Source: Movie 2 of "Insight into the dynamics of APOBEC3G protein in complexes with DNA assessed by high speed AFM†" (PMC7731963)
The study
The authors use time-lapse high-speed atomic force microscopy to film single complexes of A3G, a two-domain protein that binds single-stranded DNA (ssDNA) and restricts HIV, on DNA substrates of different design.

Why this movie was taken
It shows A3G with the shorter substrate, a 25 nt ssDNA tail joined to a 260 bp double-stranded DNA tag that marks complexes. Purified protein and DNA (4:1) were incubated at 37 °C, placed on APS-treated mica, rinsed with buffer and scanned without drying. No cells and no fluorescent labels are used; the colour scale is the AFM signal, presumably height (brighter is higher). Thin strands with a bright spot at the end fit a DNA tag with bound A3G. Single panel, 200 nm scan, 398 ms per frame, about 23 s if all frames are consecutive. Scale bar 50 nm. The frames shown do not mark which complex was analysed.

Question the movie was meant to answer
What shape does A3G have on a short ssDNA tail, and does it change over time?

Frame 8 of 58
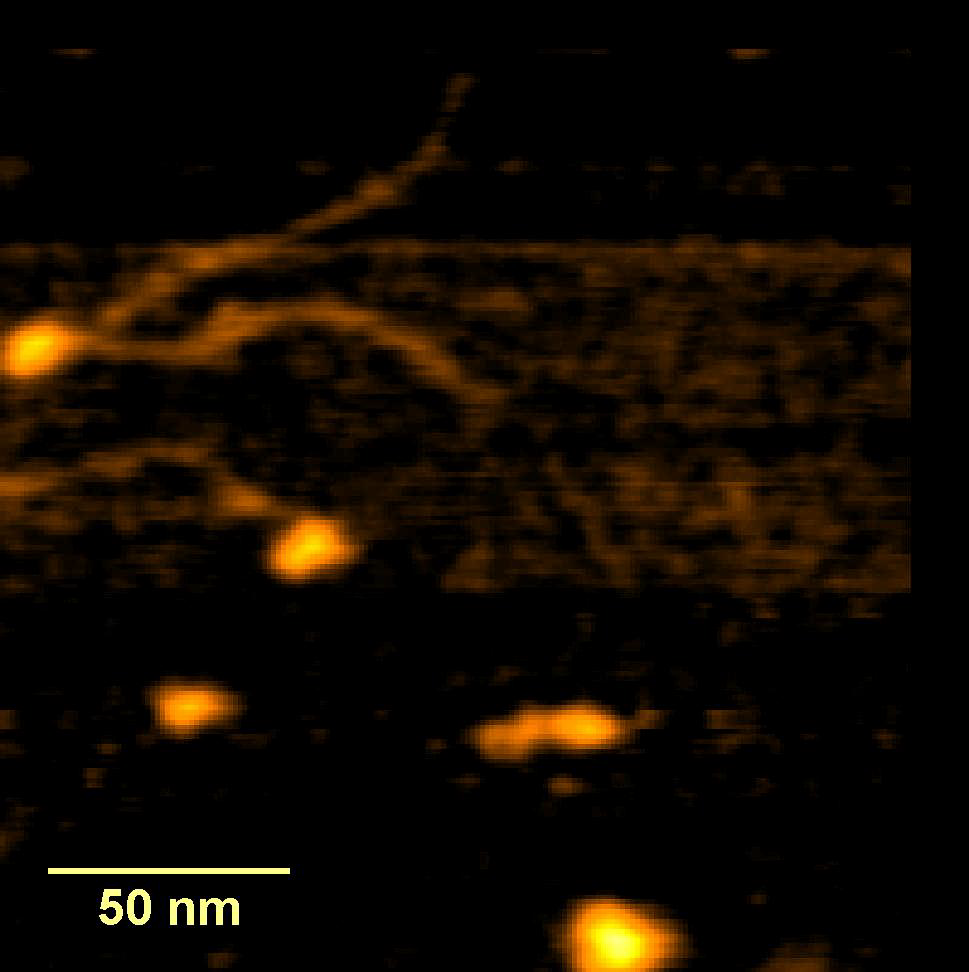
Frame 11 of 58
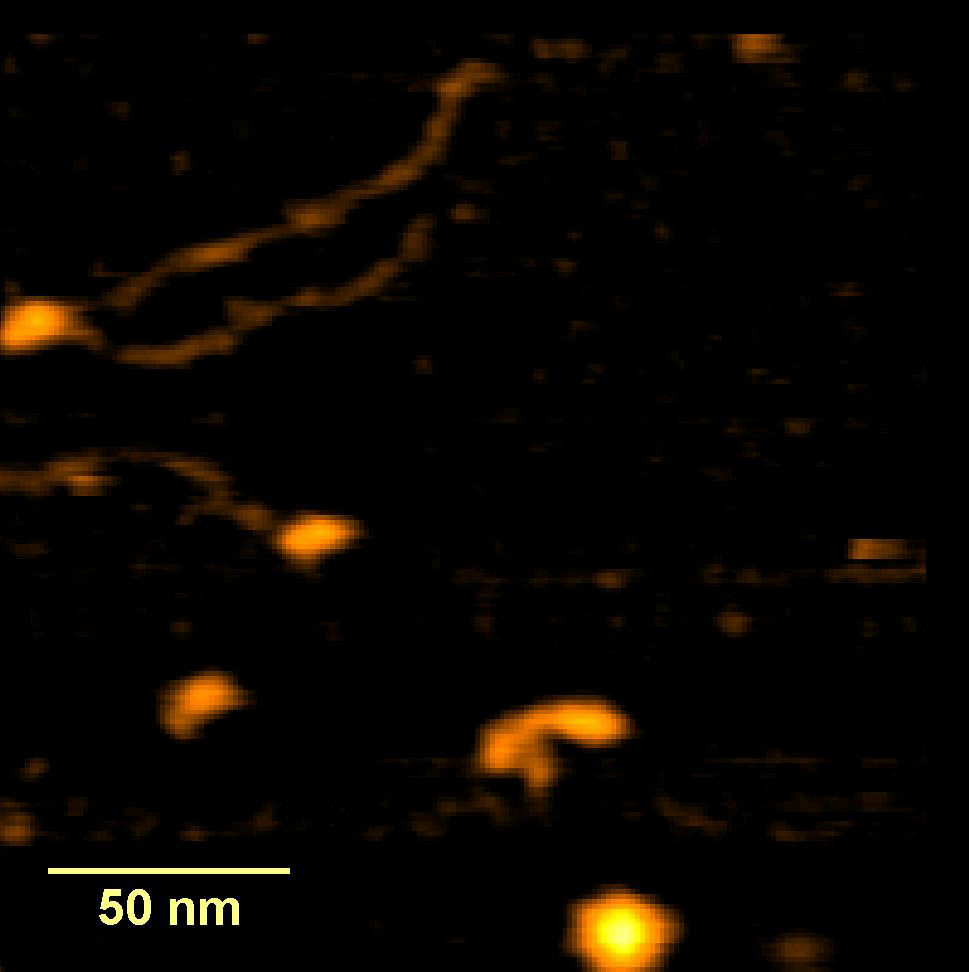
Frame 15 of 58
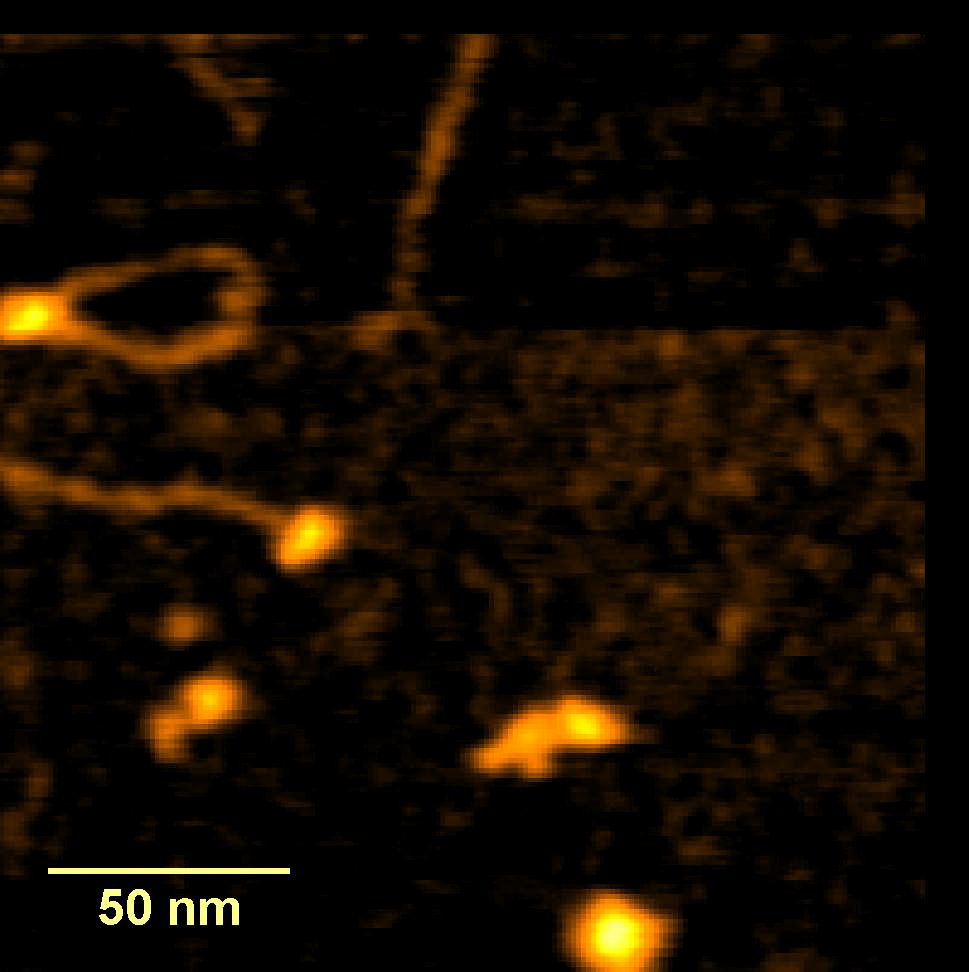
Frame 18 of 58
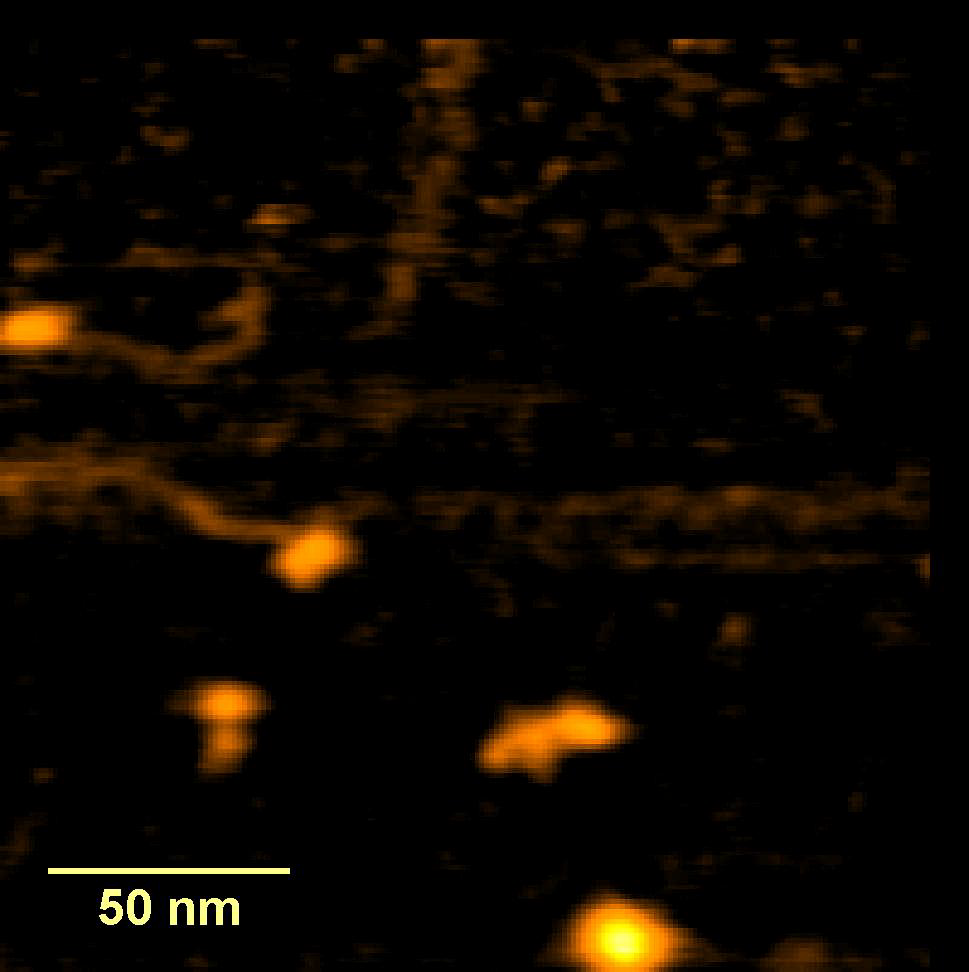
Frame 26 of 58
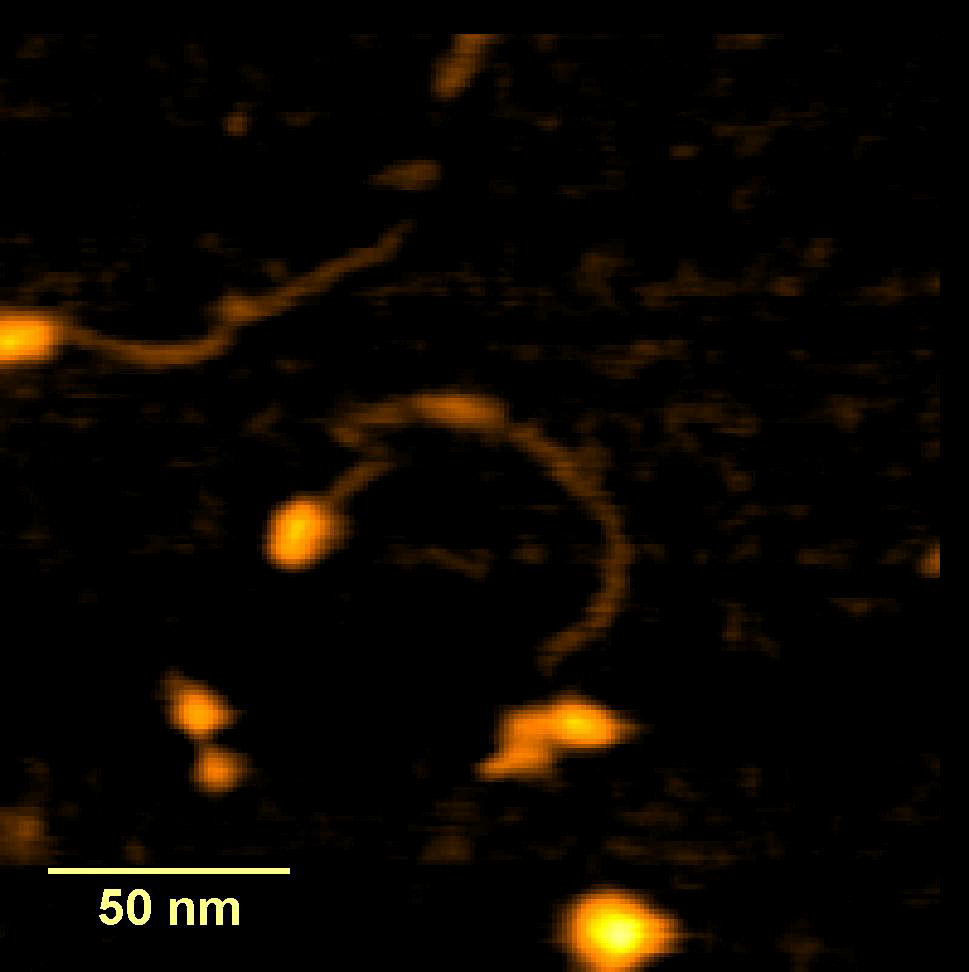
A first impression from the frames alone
An untagged particle opens into two tethered lobes for several seconds, then recloses. The particle is single up to about frame 10, bent at 11, clearly two unequal lobes at 12-14, necked at 18-23, widely split at 26, and one body again at 30. The smaller lobe moves around the larger one. The notes found its total signal similar to the tail-bound A3G whether split or single. Other AFM work describes dumbbell and globular forms of monomeric A3G (PMC6298963). Inference: this may be free A3G with separated domains, while the tail-bound protein nearby stays globular, so ssDNA may hold the domains together. The 13 nm spacing at frame 26 is wide for one monomer, and a bound fragment could form a lobe.

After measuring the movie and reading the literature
Untagged particle opens, then recloses
One of the protein-like particles with no visible DNA tag stretched into a large and a small lobe for about eight seconds and closed again with no detected gain of material; what the lobes are is untested, and nothing here shows that DNA would have kept it shut.

What the particle is cannot be tested here: there is no height scale, single-domain control or stain for nucleic acid. And the idea that ssDNA holds A3G's domains together fails against the paper's pooled data, 16% dumbbells in free protein, 35% and 65% on short and long tails.

What is seen is one episode in one particle with no DNA tag. It is one body to frame 10, bent, necked or split in frames 11-29 (about 7.6 s), and one body again from frame 30. Two peaks are resolved in 10 of 19 frames, at most four in a row. Fitted lobe distance is at least 8 nm in 14 of 18 frames, up to 12.7 nm; the small lobe carries about a quarter of the signal and swings by some 80 degrees.

Did a second object simply dock? Against the elongated neighbour, signal during opening is 0.98 of that in compact frames (interval 0.92-1.04), so a gain of one third is excluded. Against the tail-bound complex it is 0.90 (0.80-1.02), and in the resolved frames 0.85 (0.75-0.97), a small loss that goes against strict conservation and may come from thresholding. The measure does detect shedding: 2 of 5 untagged particles in movie 1 lost a third or more of their signal. I put internal rearrangement at about 0.7.

A monomer with separated domains is the simplest identity, about 0.4. Duration fits: the paper shows a long-lived bound dumbbell reaching 9.5 nm and a few lifetimes of 10-20 s. Width and asymmetry fit less well. Seven of 18 frames exceed 9.9 nm, about the top of the plotted distances; free dumbbells average 4.4 nm with nearly equal lobes; and a 5-8 residue linker should reach about 7 nm by my estimate. A loosened oligomer, partial unfolding, a nucleic-acid tether or a docking fragment remain open. The same group finds mostly dimers at one 4:1 mixture.

The event is not typical. In movie 1 the two smallest untagged particles showed no genuine split in 160 and 141 frames; larger ones gave brief flags, a few beyond 8 nm.

Fig. 5 frame 19 shows this particle elongated outside the circle, without comment. The nearest opened paper is the source itself; the earlier free-monomer study could not be opened. I rate this as one unusual example of a reported motion, and not as evidence about DNA.

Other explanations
1. Oligomer with a part extended or loosened (about 0.25; inference). For: small lobe about 25%, wide spacing, and dimers dominate in the group's 16 nM protein to 4 nM DNA mixture, 4:1. Against: half the signal of E, smallest class in view; not decisive, since T matches it and could be a dimer.
2. Fragment or second protein that docks and leaves (about 0.2). For: wandering spots and shed pieces in movie 1; an extra spot above the particle at frame 15; if a piece were part of it from the start and simply left at frame 30, loss then is not seen (30-35 signal is equal or higher). Against: no gain on opening, no clear departing spot at 29-31. The spot search was too noisy to exclude it.
3. Partly unfolded or surface-stretched monomer, or untagged nucleic-acid tether (about 0.1). Explains the width; untested.
4. Tip or scan artefact (about 0.05). Against: neighbours do not double in the same frames and the lobe axis rotates.

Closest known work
Nearest opened paper: PMC7731963, the source. Same: reversible globular-dumbbell exchange in free and bound A3G, with long-lived bound dumbbells to 9.5 nm. Left as new: one untagged particle with a 9-13 nm, 3:1 opening.
Its ref. 28 on free monomers is probably nearer, but I could not open it (searches 16, 20, 27, 37; attempted id), so it may already contain such events.
PMC6298963 (passages opened): restates the dumbbell model and 8-residue linker; oligomer volumes by concentration; no movie of this event in the passages read.
PMC6994475 (passages opened): rhesus A3G crystals, 5-residue linker, two packings; no wide opening in the passages read.
PMC9505750 (passages opened): SAXS of A3G with ssDNA; the dumbbell there is the oligonucleotide envelope.

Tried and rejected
A check used a wrongly centred window; its aspects and volumes are discarded. A check started from wrong positions for four of five particles; redone in a check. A check was too noisy to decide on arriving or leaving fragments. Two-Gaussian distances of 5-7 nm are not evidence of domains, since compact bodies give them; for the same reason the fitted main-lobe share before opening (0.69 of T, against 0.70 during and 0.93 after) cannot show that the main lobe shrank on opening. Equality of signal by rank test alone was judged too weak, so intervals were computed. Absolute mass from brightness was not attempted.

